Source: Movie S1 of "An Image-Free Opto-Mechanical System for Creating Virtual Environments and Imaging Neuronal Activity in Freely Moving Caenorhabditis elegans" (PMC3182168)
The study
The authors build a system that follows a small fluorescent target in an untethered animal. A four-quadrant photomultiplier senses where the target's light falls, and a motorized stage moves to compensate. They use it for optogenetic stimulation and calcium imaging during locomotion.

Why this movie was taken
It is a performance test of the tracking. A larval C. elegans crawls in a fluid-filled matrix in a microfluidic chamber. The tracked target is the pharynx, labelled with tdTomato (myo-2 promoter); this fluorescence is not shown. Top: whole-animal view from the 4x spotting camera (infrared light, grey), mounted above the moving stage. In similar movies of this paper the bright ring is reflectance from the 63x objective beneath the preparation. Bottom: velocity (µm/s) against time for the whole recording, with positive values labelled Forward and negative Reverse; the red dot marks the current frame. The time axis covers about 30 s. No scale bar.

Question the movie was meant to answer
How does the tracking system perform while the larva crawls freely, and at what speeds does the animal move?

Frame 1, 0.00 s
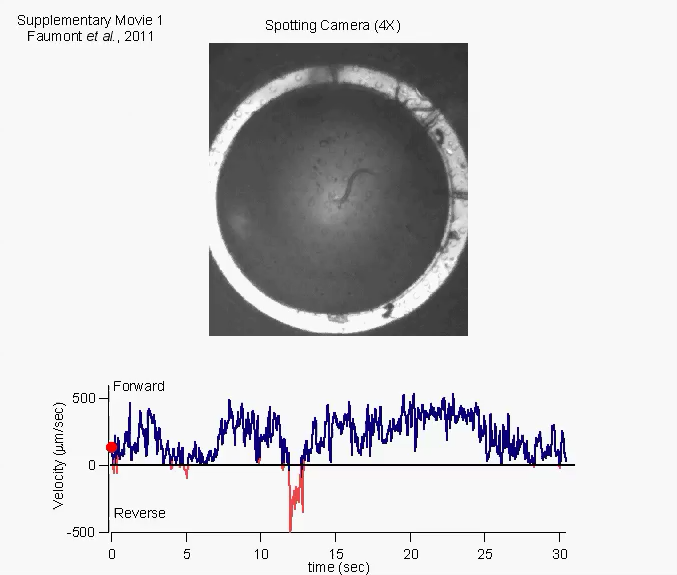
The system is a crawling C. elegans larva, whose nervous system turns waves of muscle contraction into movement. In work on adults and older larvae, excitatory cholinergic motor neurons contract body-wall muscle on one side while GABAergic neurons relax the opposite side. Proprioceptive coupling helps pass each bend along the body. Head-to-tail waves push the animal forward and tail-to-head waves push it backward, with premotor interneurons such as AVB and AVA biasing the choice. The matrix resists sideways slip, so bending becomes thrust.

The experiment asks whether a stage guided by tdTomato in the pharyngeal muscle can keep up with this free behaviour. Because the pharynx lies in the head, the measured speed probably includes some head swinging as well as travel of the whole body.

The larva now holds a shallow S, with bends in opposite directions along its length, as expected of an undulating crawler. Its blunter end lies near the objective's axis and the body tapers away from it, so this is probably the tracked head. The marker reads a modest forward speed, roughly 130 µm/s, amid brief dips below zero that may be head movements or tracking noise rather than true reversals. One still posture cannot show which way the wave is travelling.

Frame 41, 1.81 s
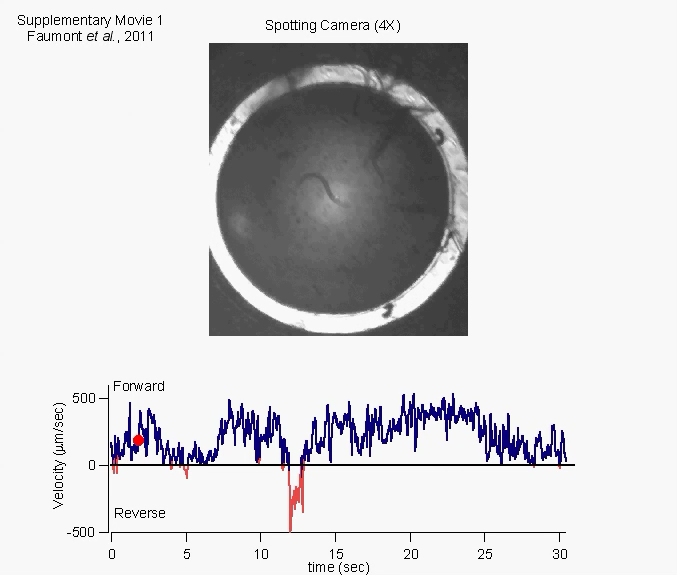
The larva is reorienting through two deep forward bends to the same side rather than backing up. The head first hooks sharply and the whole body folds into a U. By about 1.2 s that tight bend has run back to the tail, and the front has straightened along nearly the opposite course. The head then bends to the same side again and the body opens into a C. By now this second bend sits in the rear half while the front curves slightly the other way, a shallow S. Both bends pass from head to tail, which is the forward wave that the first still could not show. The leading end stays near the objective's axis throughout, which supports calling it the head.

Speed swings between about −60 and 220 µm/s as the hook forms, then is mostly 100–270, with a brief spike above 450, as the head leads off along its new path. The initial negative dips show no visible retreat, so they are probably head movement.

In adults, head and neck motor neurons such as SMD and RIV help drive steep turns. A similar one-sided bias, lasting two bends, probably acts here, though neither neural activity nor which side is ventral is visible.

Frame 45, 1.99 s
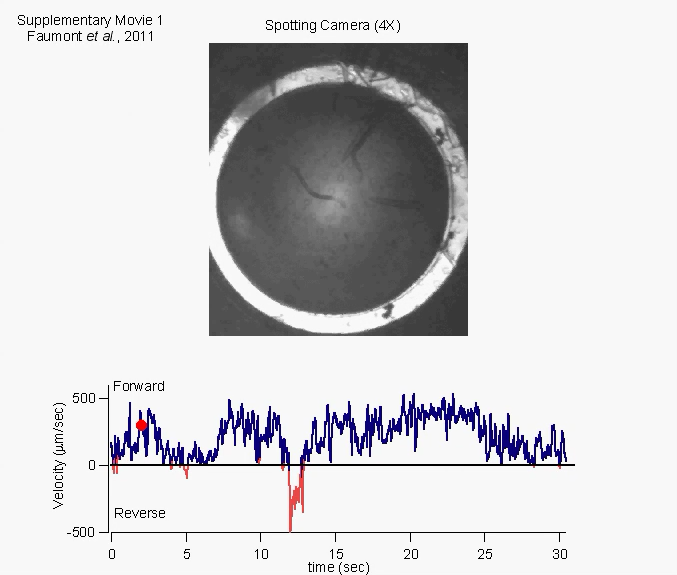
The larva is now driving out of its turn with ordinary forward undulation. The bend left in its rear half slides back and runs off the tail, which straightens from a hook. The opposite bend behind the head moves into the mid-body, leaving the animal in an open C. The thin front end meanwhile tips to the other side, probably starting the next half-wave as the dominant side of head and neck muscle contraction switches.

Landmarks in the preparation shift rearward past the head, while the head stays near the objective's axis. The bends drift back through the body roughly in step with them, so the body is largely following its own path with little slip, and the bends are gripping the matrix. Speed climbs from about 190 to 350 µm/s and then eases to about 300. This is probably mostly real travel, although the head swing may add to the pharynx-based reading.

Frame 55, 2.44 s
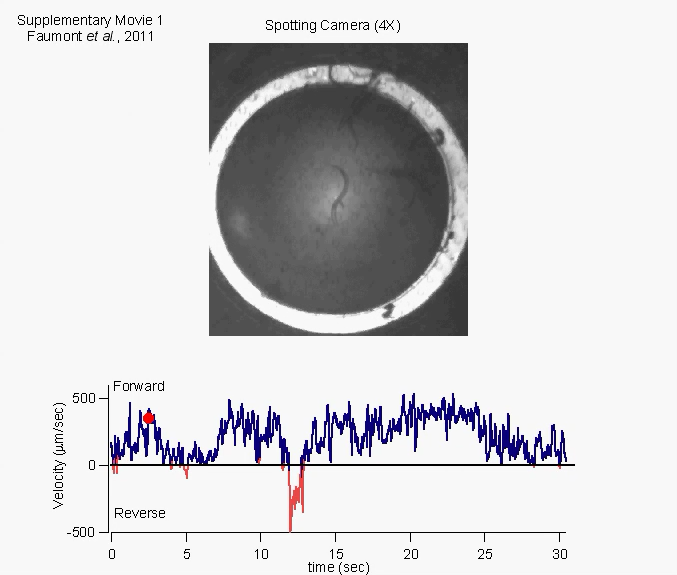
The larva steers into a new heading by bending at the head and then threading the rest of its body through that bend. The head tip first hooks over, confirming that the earlier tilt began a new half-wave. The curve deepens behind it, opens into a C and reaches the rear half, so the animal now travels at roughly a right angle to its earlier course, a sharper change than ordinary undulation usually gives.

Landmarks pass rearward while the bend stays nearly fixed relative to them, so the body again slides forward with little slip. The front appears to be curving the other way, making an S, although an apparent fork there, probably overlap with another object, makes this uncertain.

Speed falls from about 300 to 60 µm/s, then rebounds to 350, with no visible backing up. The head swing probably cut the pharynx's forward component briefly. Motor-neuron drive to body-wall muscle presumably kept the forward wave going, with stretch feedback helping pass it back.

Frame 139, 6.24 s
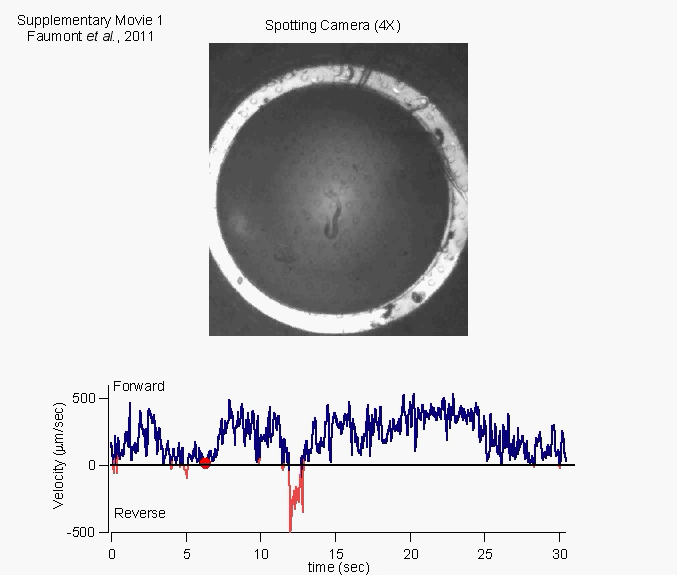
The larva slows and nearly turns back on itself by feeding its body through one very tight bend, much like an omega turn. The head first leads along the new path, then curls back beside the body. The fold deepens into a U, passes through the mid-body and now sits as a hook near the tail, while the front half straightens along an almost opposite course. This is a forward wave: landmarks reverse their drift as the head doubles back, yet the fold stays close to them, so the body is threading through it with little slip.

Speed falls from about 350 µm/s to mostly below 150, and is near zero now. A dip to about −85 µm/s near 5 s lasts about 0.2 s and shifts the landmarks by only about 10 µm, so it is probably the head pulling back slightly rather than a reversal. In adults, omega turns often follow reversals; none is seen here. Prolonged one-sided neck-muscle contraction probably set the fold, while slower forward drive may explain the low speed. Particles around the head obscure its next bend.

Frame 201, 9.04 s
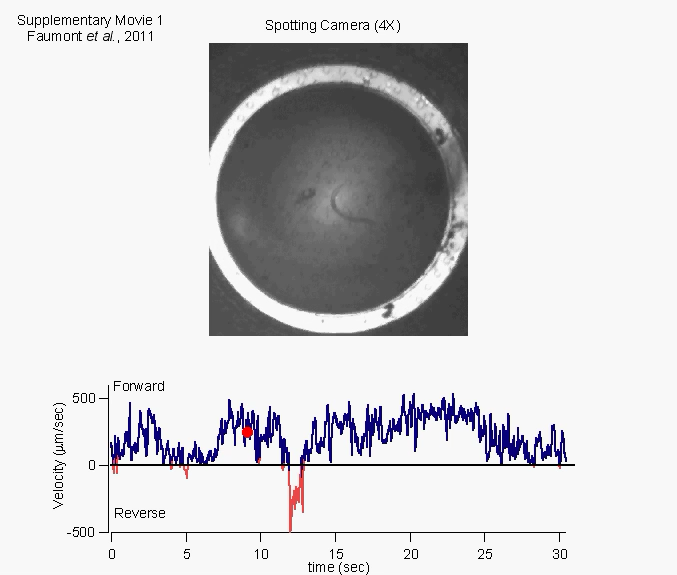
The larva leaves the turn and shifts into a fast forward run. The fold runs off its tail as the head bends toward a new side, and the deep turn gives way to alternating bends. From about 7.2 s each bend travels from head to tail and the same posture returns about every 0.6 s, so the larva now makes about 1.6 undulations per second, whereas the earlier fold alone took about 3 s to pass along the body. Landmarks keep moving rearward in much the same direction, by nearly three body lengths in all, so alternating bends now largely cancel into a steady heading.

Speed stays below about 115 µm/s until 7.05 s, jumps to about 250 within 0.2 s, then fluctuates around 200–450 and reads about 250 now, with no retreat. The landmark drift matches this, so it is real travel, not just head swing, and the body advances about one length per cycle, as expected of good grip.

Stronger drive from AVB to the forward (B-type) motor neurons probably quickened the wave. Alternatively, leaving the tight fold and the particles around the head, which it clears just as speed jumps, may have reduced resistance.

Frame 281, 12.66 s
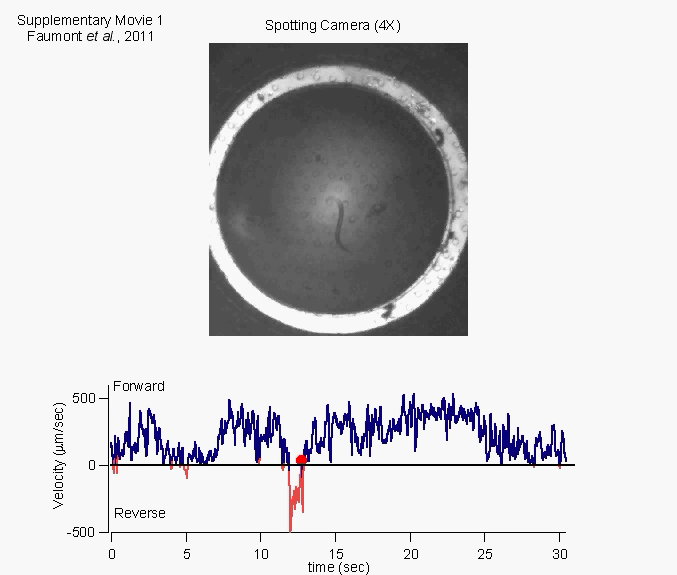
The larva breaks off its forward run and makes a true reversal, the first in this recording. It first keeps undulating ahead, mostly at 200–450 µm/s, with brief drops near zero at 9.7–9.9 s as it rounds a deep bend beside a large particle. Its head then hooks into another deep bend and its tip overlaps a smaller dark particle at about 11.5 s as speed falls to zero. The head swings clear, and about 0.4 s after the overlap the trace plunges to about −480, then holds near −150 to −300. Bends now travel from tail to head, at least two of them within about 0.6 s, which is a backward wave, and landmarks drift back beside the head by about nine-tenths of a body length.

In adults, nose touch excites sensory neurons such as ASH and FLP, which drive AVA and the backward (A-type) motor neurons. The particle may be the trigger here, though the overlap does not prove contact and spontaneous reversals are common.

The trailing body has also swung to a new direction, so the larva is not exactly retracing its path. Speed is now near zero and the head tip curls, but the trace dips negative once more, so the switch to forward is probably incomplete.

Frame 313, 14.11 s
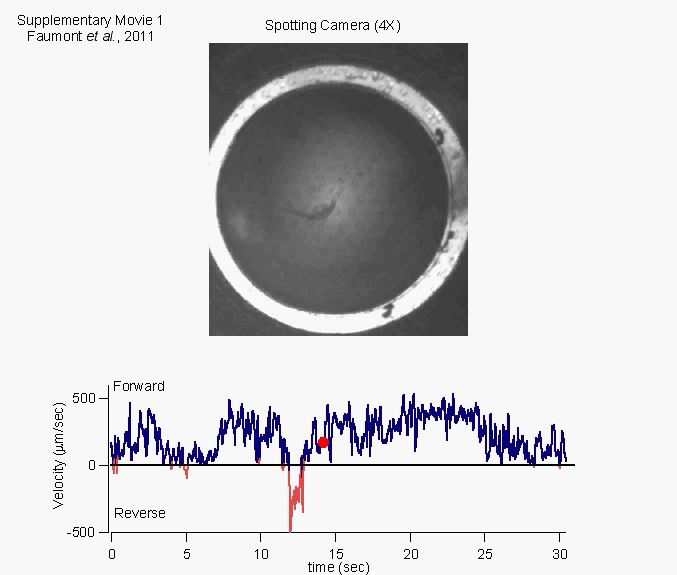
The larva finishes its reversal with an omega-like turn, then resumes forward travel. The head curl deepens into a hook, the body closes almost into a loop, and the head drives out past its own rear half. The bend is left at the tail and runs off, so this is a forward, head-to-tail wave, all within about a second. After one last negative reading while the head curls, without clear retreat of the body, speed stays near 100 µm/s during the coil, then reaches about 330 as it uncoils.

In adults, this reversal-to-omega sequence is a common escape and reorientation pattern: RIV and SMD help drive the one-sided head bend, while tyramine from RIM deepens it by reducing GABA release from VD neurons (PMC3614513). The head circuit may act similarly here, but VD neurons arise only after hatching, so a very young larva may deepen its turn another way.

At about 13.4 s, still uncoiling, the larva runs its head onto the large particle it skirted at 9–10 s, not the small one met before the reversal. Speed falls to about 115 µm/s without reversing, and the head bends to the other side. Contact alone therefore does not reliably trigger retreat. In adults, however, touch-evoked reversals are suppressed during turns (PMC10617738), so touch remains possible as the earlier trigger.

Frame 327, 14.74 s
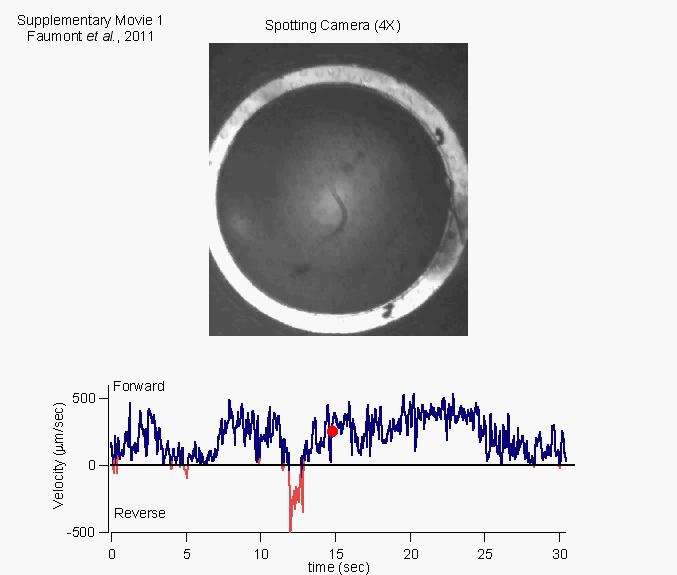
The larva crawls past the particle and carries on forward through about one full undulation. The bend that had started at its head runs back and off the tail by about 14.5 s, with a weaker opposite bend following it. The head then bends to the first side again at about 14.4 s, and this new bend reaches the mid-body by 14.65 s, turning a nearly straight posture into a C while the opposite curve leaves the tail. The particle slips from beside the body to well behind the tail, so the animal has really advanced, by most of a body length.

Speed rises from about 170 to 400 µm/s, falls briefly almost to zero, then recovers to about 265. Landmarks keep drifting rearward across that dip, and the head has just swung sideways, so the pharynx probably lost its forward component for a moment rather than the whole body stopping. Switching of neck-muscle drive between sides probably produced the swing, while B-type motor neurons kept passing the bend backward.

The new bend carries the head away from other particles nearby. This could be avoidance, but ordinary alternation of bends explains it equally well.

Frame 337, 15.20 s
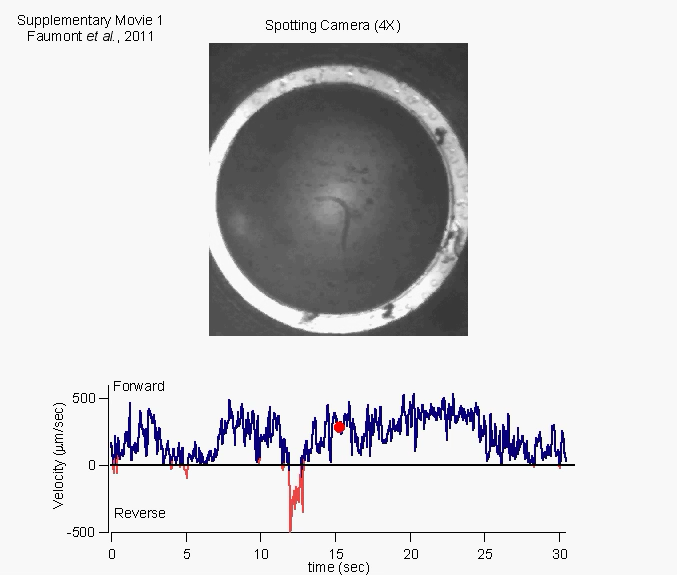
The larva keeps crawling forward while its head swings first to one side, then sharply to the other, starting two successive half-waves in under half a second. The old mid-body bend runs off the tail as the head tilts toward the particles. That tilt becomes an opposite curve that slides rearward and flattens, and the head then hooks back, leaving the front third almost at a right angle to a nearly straight rear.

The first swing takes the head up to the particles I had suggested it might be avoiding, which weakens that idea. Overlap there partly hides the tip. The larger swing then turns it away, so touch may have deepened the bend, though normal alternation or a spontaneous steering bias would also fit. There is no retreat.

Speed rises from about 270 to 400 µm/s and eases to about 300 as landmarks drift rearward, so propulsion continues through the turn. Head and neck motor neurons are probably switching sides while B-type neurons sustain the forward wave.

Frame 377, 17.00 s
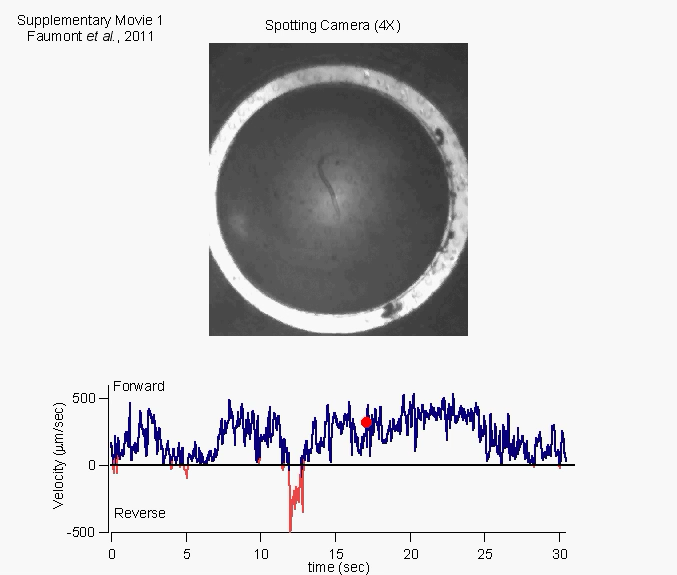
The larva keeps crawling forward but turns its course almost completely around, doing so over several half-waves rather than in one omega-like coil. Its head swings back to the opposite side, then hooks again, nearly restoring the starting posture within about 0.6 s, which suggests roughly 1.7 undulation cycles per second. The head then leads onto a new course and deepens its next bend in the same rotational direction. That bend passes from behind the head into the rear of the body, leaving the front nearly straight along a path close to opposite the original.

The repeated hook forms with no dark particles close to the head, which favours ordinary alternation over touch as the cause of the earlier one. At about 16.0 s the head tip does overlap a small dark particle, which then slides back along the body without any retreat.

Speed holds around 250–400 µm/s, sinks to about 85 by 16.6 s after that meeting as the head hooks again, then recovers to about 330 without reversing. A steering bias in head and neck motor neurons, superimposed on the B-type forward rhythm, could make bends toward one side deeper and rotate the heading; drag or touch from the particle could have added to the slowing.

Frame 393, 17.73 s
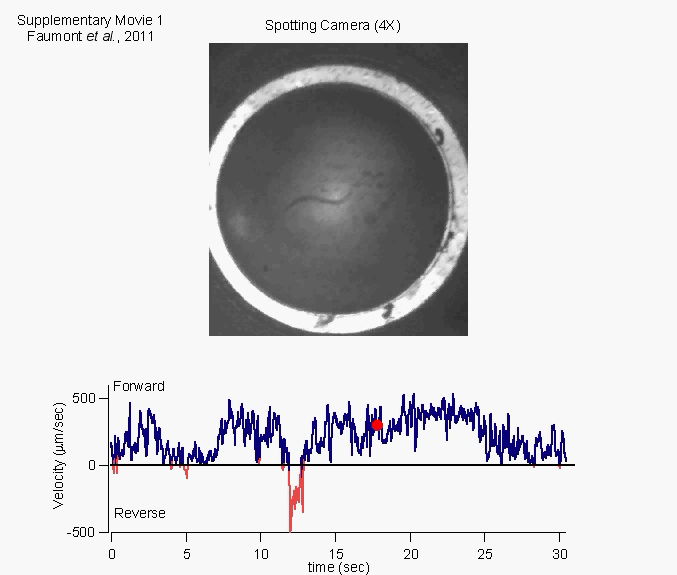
The larva turns through roughly another right angle, then settles into alternating forward bends. Its head hooks over from about 17.1 s, the bend deepens into a U, and the body threads through it until the tail straightens. This bend has the same rotational sense as the one leaving the tail at the start, supporting a steering bias in the neck motor neurons on top of the B-type rhythm. The head then bends the opposite way and back again, leaving a shallow S. Two same-side head bends about 0.55 s apart suggest roughly 1.8 cycles per second.

Speed reads about 330–400 µm/s, drops to about 75 as the hook is deepest at 17.27 s, then runs at about 300–430 without reversal. Landmarks stay close to the deep bend, so slip is small. Comparing speed with landmark movement makes the animal roughly 200–250 µm long, probably an early L1, since larves hatch at about 0.2 mm (PMC10939432), though there is no scale bar. Only three of the adult's eight ventral cord motor neuron classes exist at hatching (PMC3240509), so the B-type drive may come mainly from DB neurons. The head now approaches particles, with no visible response yet.

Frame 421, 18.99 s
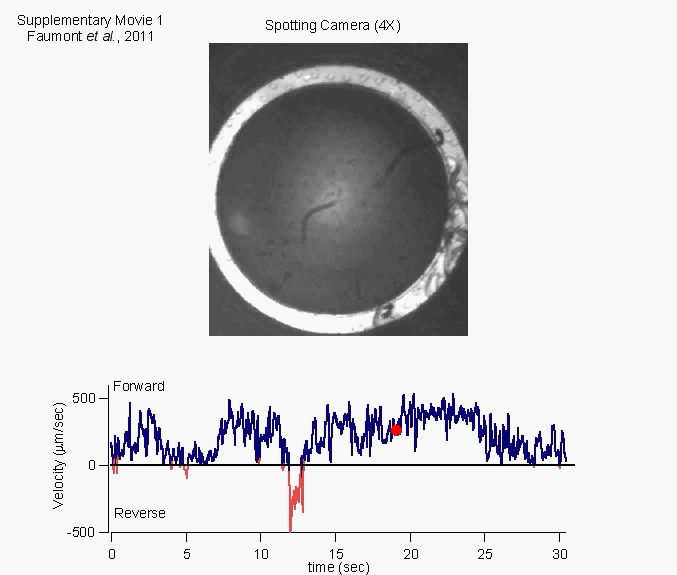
The larva crawls straight through the particle cluster and keeps its forward rhythm, but slows while its head is among the particles. Its head enters the cluster by about 18 s. The particles then pass along its body and end up well behind the tail, a real advance of about one and a half body lengths. Same-side head bends recur about 0.6–0.7 s apart, or 1.5–1.7 undulations per second. Bends to the two sides now largely cancel, so the earlier steering bias has weakened.

Speed drops from about 420 to 180 µm/s as the head meets the particles and stays below 200 for about 0.3 s, then recovers to about 350 and reads about 270 now. In adults, dopaminergic mechanosensory neurons such as CEP slow crawling on textured bacteria. Something similar might act here, but drag could also explain the slowing; its length makes a single head swing less likely. Contact again brings no retreat, further weakening touch alone as an explanation for the reversal.

A long, curved object now lies ahead. It could be another worm, but it shifts with the landmarks and shows no clear movement of its own.

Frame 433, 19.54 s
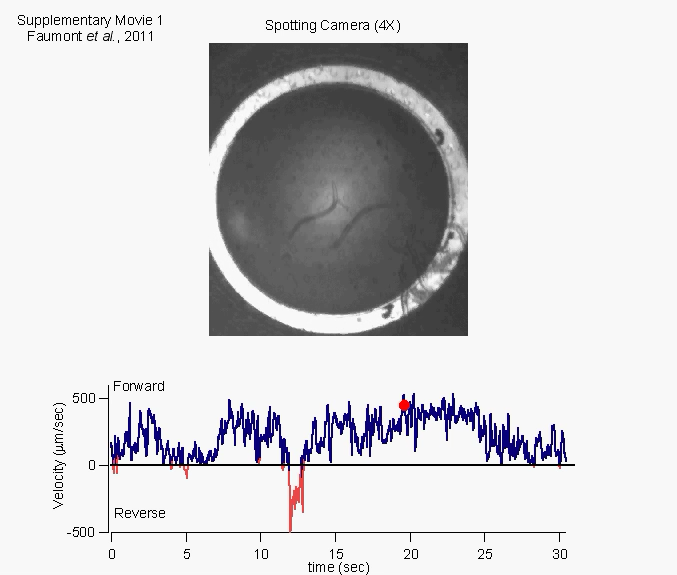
The larva has quickened its forward rhythm and is accelerating out of the particle cluster. A bend starts behind the head, passes through the mid-body and leaves the tail as the next, opposite bend follows. Each posture recurs after about 0.46 s, the half-wave at the head now matching one just after the interval began. This suggests about 2.2 undulations per second, up from 1.6–1.7.

Speed dips from about 340 to 230 µm/s as the head swings, then climbs to about 450. The body advances nearly one length per cycle relative to landmarks, consistent with good grip. Faster cycling therefore probably explains much of the gain, although head movement affects the momentary readings. Stronger AVB drive to B-type motor neurons could cause it; lower drag beyond the cluster could contribute.

The long curved object drifts past without undulating, so it is not an actively crawling worm; a still worm, debris or a track remain possible. The fork at the larva's head is probably overlapping debris.

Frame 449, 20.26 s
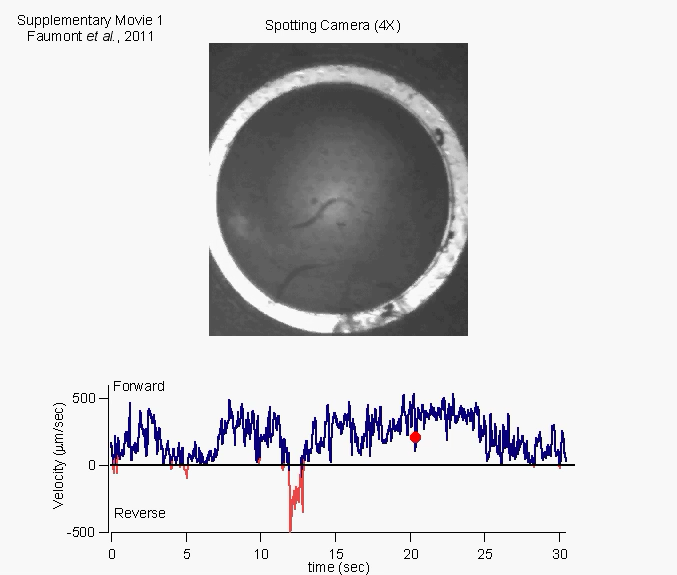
The larva sustains its quick forward run past the particle cluster. A head bend becomes a mid-body curve and moves toward the tail, and the posture at 19.54 s returns by about 20.05 s. That gives about 2 undulations per second, close to the previous estimate and compatible with continued strong drive to B-type motor neurons after the cluster. The rear settles at a shallower angle each time, so the course is veering slightly.

Speed swings from about 460 to 235 µm/s, up to about 510, then down to about 220. Both low readings come as the head bends to the same side. During the second, the tail still advances past a dark particle, so this is probably mostly the head losing forward motion rather than the body stopping.

That particle passes close beside the head without retreat. The long object keeps its shape and drifts with the particle, so it is not crawling. The head's fork has gone, supporting a passing overlap or frame blending rather than anatomy.

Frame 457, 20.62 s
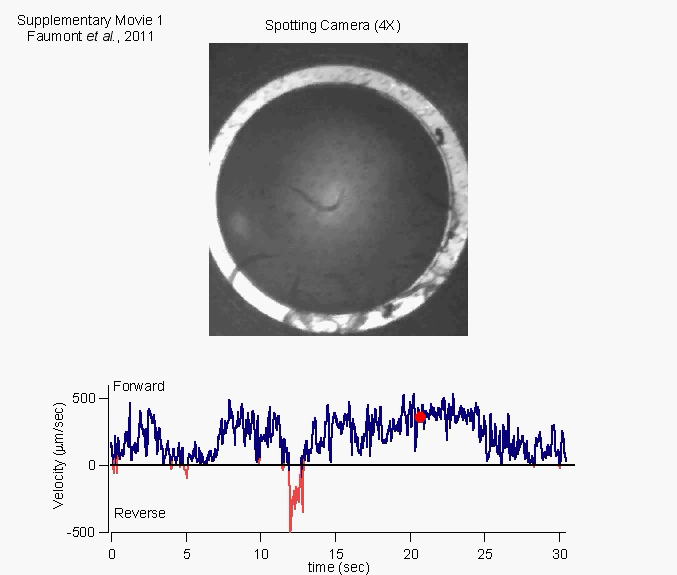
The larva completes about one half-wave of its quick forward run, swapping the dominant bend from one side of the body to the other. The curve behind its head slides into the rear half and then runs off toward the tail by 20.58 s, while an opposite curve forms in front. The tip now hooks up steeply from a nearly straight rear. This near-mirror posture after about 0.3 s fits the earlier estimate of roughly 2 undulations per second. Head and neck muscle drive has probably switched sides while B-type motor neurons keep passing the wave back.

Speed recovers from about 210 to 380 µm/s and stays near 360 despite the deep new hook. Sideways head bending alone therefore does not explain the earlier dips; the side or phase of the swing, or a brief change in propulsion, may also matter. Landmarks drift rearward by roughly two-thirds of a body length, confirming real travel, with no retreat after passing the particle.

